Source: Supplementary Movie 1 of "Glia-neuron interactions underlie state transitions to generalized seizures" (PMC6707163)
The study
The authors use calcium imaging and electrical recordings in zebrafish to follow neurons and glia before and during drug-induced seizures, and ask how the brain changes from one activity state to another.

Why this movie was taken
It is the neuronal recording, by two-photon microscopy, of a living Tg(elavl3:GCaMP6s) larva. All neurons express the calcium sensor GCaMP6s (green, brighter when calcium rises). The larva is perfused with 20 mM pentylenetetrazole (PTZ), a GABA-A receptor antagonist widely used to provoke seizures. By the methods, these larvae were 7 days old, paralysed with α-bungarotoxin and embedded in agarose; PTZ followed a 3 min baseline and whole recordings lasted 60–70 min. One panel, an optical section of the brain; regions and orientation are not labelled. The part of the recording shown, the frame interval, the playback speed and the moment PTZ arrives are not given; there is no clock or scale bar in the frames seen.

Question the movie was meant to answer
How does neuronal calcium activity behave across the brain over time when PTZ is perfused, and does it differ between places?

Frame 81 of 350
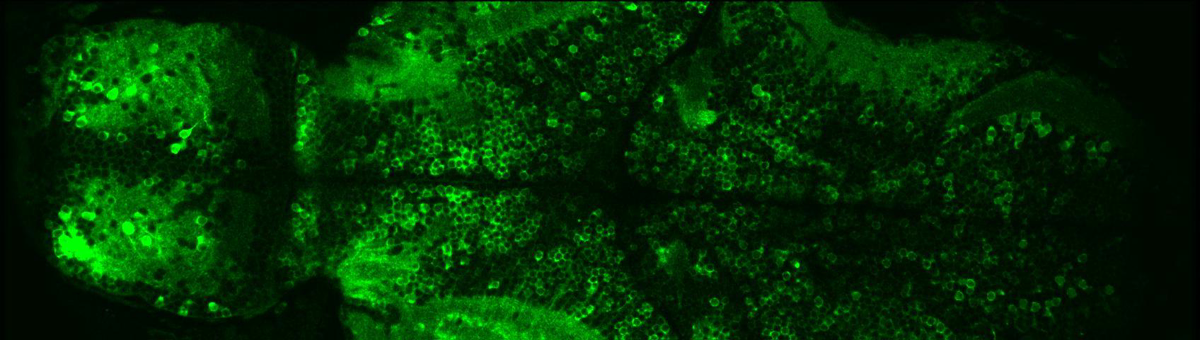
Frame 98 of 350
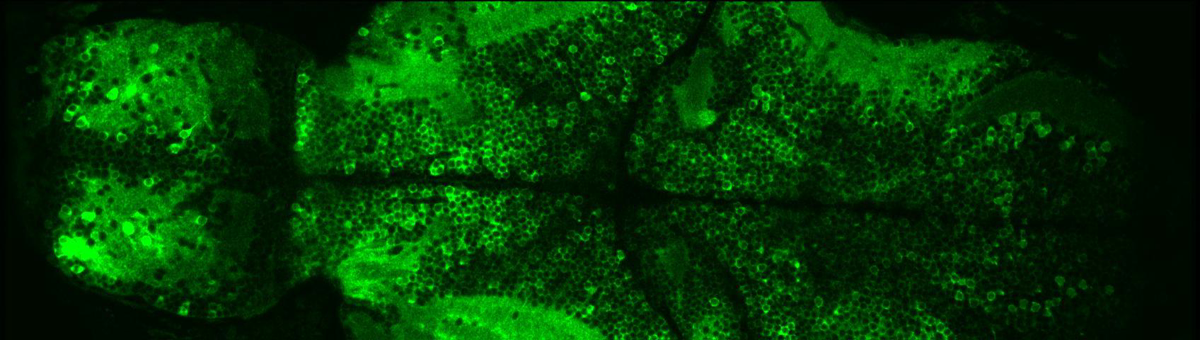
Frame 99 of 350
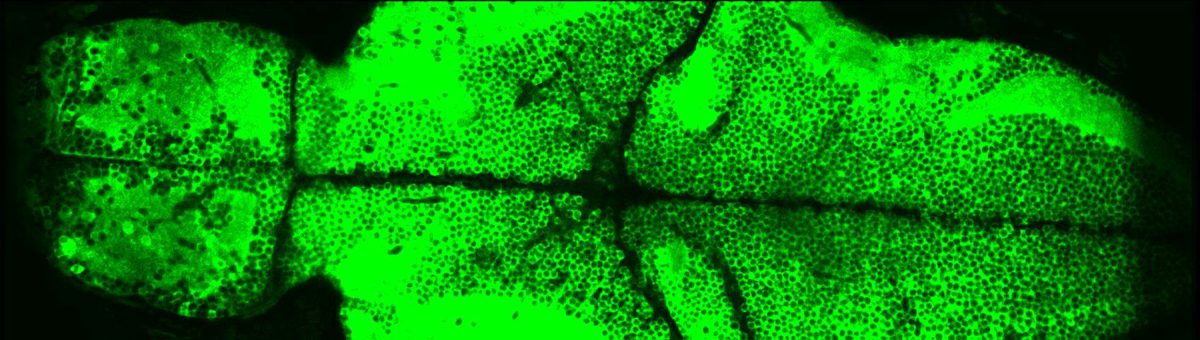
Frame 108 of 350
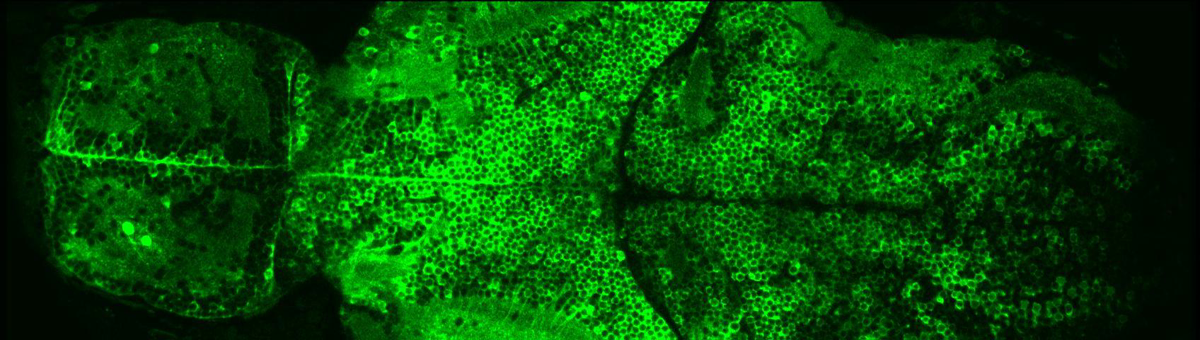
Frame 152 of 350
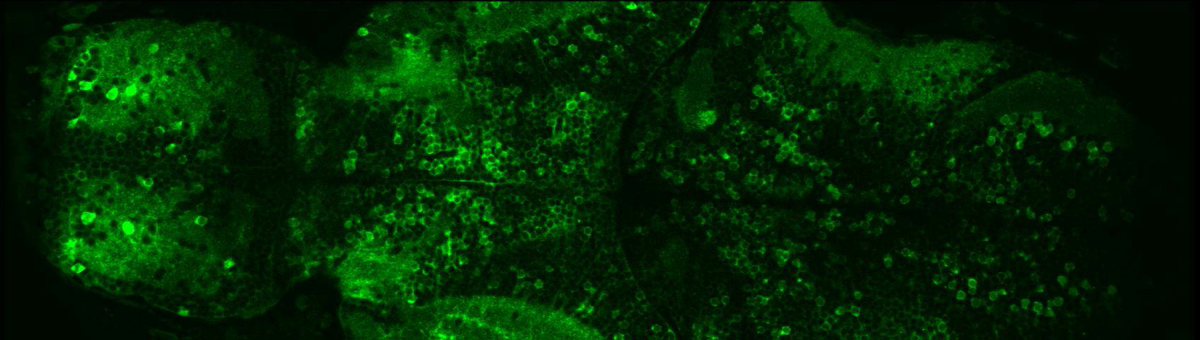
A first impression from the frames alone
Two filled neurons run opposite to the network and swap which one stays active after each discharge. Seen: both are very bright at 81-98, dim at 99-100, bright again at 108 and dim at 110. After the first discharge one stays filled from 130 to 210 while the other's place is dark. At 234 the pattern reverses: the long-silent one is bright and its partner weak. From about 241 neither is prominent. The reversible filling, nucleus included, argues against fixed overexpression or a dying cell as the only explanation. Inference: these may be inhibitory or otherwise specialised neurons that fall into depolarisation block or are actively inhibited during discharges. Their late silence falls within the frequent-bursting period.

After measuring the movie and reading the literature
Two forebrain spots fade and refill around discharges
In one fish larva, two neighbouring steadily bright spots in the forebrain go dark as the first seizure discharge sweeps the brain, refill as it fades and dip again with smaller bursts; many other bright cells also fade, but only these two out of 54 repeated the whole cycle.

What speaks against the lead comes first. A consistent antiphase with discharges was not shown: at four early events the bright cells fell about as often as their own fluctuations would give, and of the late traces only A2, falling at 14 of 15 events against a rate of 0.66, clearly exceeded it. Slow correlations were near zero around the first discharge. No second PTZ neuronal fish is available, and the pilocarpine cells traced had faded before their discharge.

What remains is seen plainly. Two bright positions in one telencephalic lobe start to dim in frame 99, when the posterior telencephalon lights up, and by 102-104 are at or below the surrounding neuropil. They are full again at 107-108, then dip at 110 and 114, with a further drop at 120, each within a frame of a smaller burst. Tissue shift here is half a pixel or less, and the unlit somata stay in place.

Counting sets the scale. Of 54 bright telencephalic cells, 39 lost at least 30% of raw signal by 102-104; 10 of these first rose. Nineteen of the 39 recovered by 109, but only 2 of 54, positions A and B, repeated the whole sequence. At the second discharge 11 of 41 bright cells fell. Fading is therefore common after the first discharge; rapid cycling is rare.

The 'swap' dissolves on inspection. Position A is two touching cells. A1 fills only from about frame 71, stays full through 130-210, and never relights after 212. A2 flickers to the end. B is mostly dark through 130-210 and returns for about 15 frames at 227-240. Both positions are bright together at 107-109 and 112.

The inferred account is that tonically active neurons slow or stop with the discharge and recover separately. Inhibition, loss of drive and depolarisation block were not tested. Block is less attractive because no rise precedes the fall, although clipping could hide a small one. Transmitter identity is unknown, and nuclear filling is readable only in unclipped frames.

The source paper does not report this. Its figures show mostly positive correlations in seizures, regional averages, and example cells that rise; its heat map is mixed in the telencephalon but unreadable cell by cell. The nearest opened work finds a third of rodent cortical neurons slowing in absence seizures. What is new is small: a fast dark-and-refill sequence at two positions in one zebrafish.

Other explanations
1. General post-discharge depression of the telencephalon, with A and B at the fast end: about 0.25. For: 39 of 54 cells and the anterior neuropil fall. Against as a full account: A and B are full at 107-108 while E and F and the neuropil remain low.
2. Depolarisation block: about 0.12. For: reported in seizing interneurons (opened; a check, abstract). Against: expected to begin with a calcium rise; A and B are already lower at 99 and reach or pass below neuropil by 102-104. Clipping at 98 could hide a small rise, and 10 of 39 other cells did rise first.
3. Axial movement: about 0.05 for the 99-120 cycles, about 0.1 for A1's later absence. Hindbrain shifts up to about 4 px and texture similarity falls late, and there is no z record; but telencephalic shift is 0.5 px or less and dark somata persist at the same coordinates.
4. Clipping or display scaling: below 0.03 for the cycles; it does limit the nuclear-filling claim.
5. Mutual A-B exchange: below 0.05 (both bright at 107-109 and 112, both dark late).
6. Inhibitory identity: not testable, no transmitter label in this fish.

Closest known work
Nearest opened: PMC13132605, rodent absence seizures, 17 of 52 cortical neurons (33%) decreased firing and 22 (42%) increased. Same: a subset falls while the network discharges. Differs: rodent, spike-and-wave, electrodes. 
PMC4124984 (opened): human fast-spiking cells first increase, then stop by depolarisation block; here no first rise seen at A or B. 
PMC13550772 (opened): post-seizure reduced activity in larval zebrafish escape circuit; same species and post-seizure depression, but slow and without per-burst cycling. 
PMC6424556 (opened): PTZ zebrafish, ictal events involve over 90% of cells; single cells in tectum only. 
Not opened, abstracts only: PMC12295800, PMC11913739, PMC4671476, PMC3799238. Unavailable: PMC3134302, PMC9804334. 
Left as new: the fast dark-and-refill sequence at 2 of 54 bright telencephalic positions in one zebrafish.

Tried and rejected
Rejected: single cell at A; paired swap; 'silenced at every discharge' (event test); contralateral pairing as a finding; in-plane drift for telencephalon; identical consecutive frames (none). High-pass texture correlation was ambiguous because texture changes with activity. An earlier contrast-based count (34 falling, 9 recovered by frame 108) was replaced by raw counts, because neuropil brightening alone can lower contrast. One pilocarpine trace run failed on memory and was repeated.

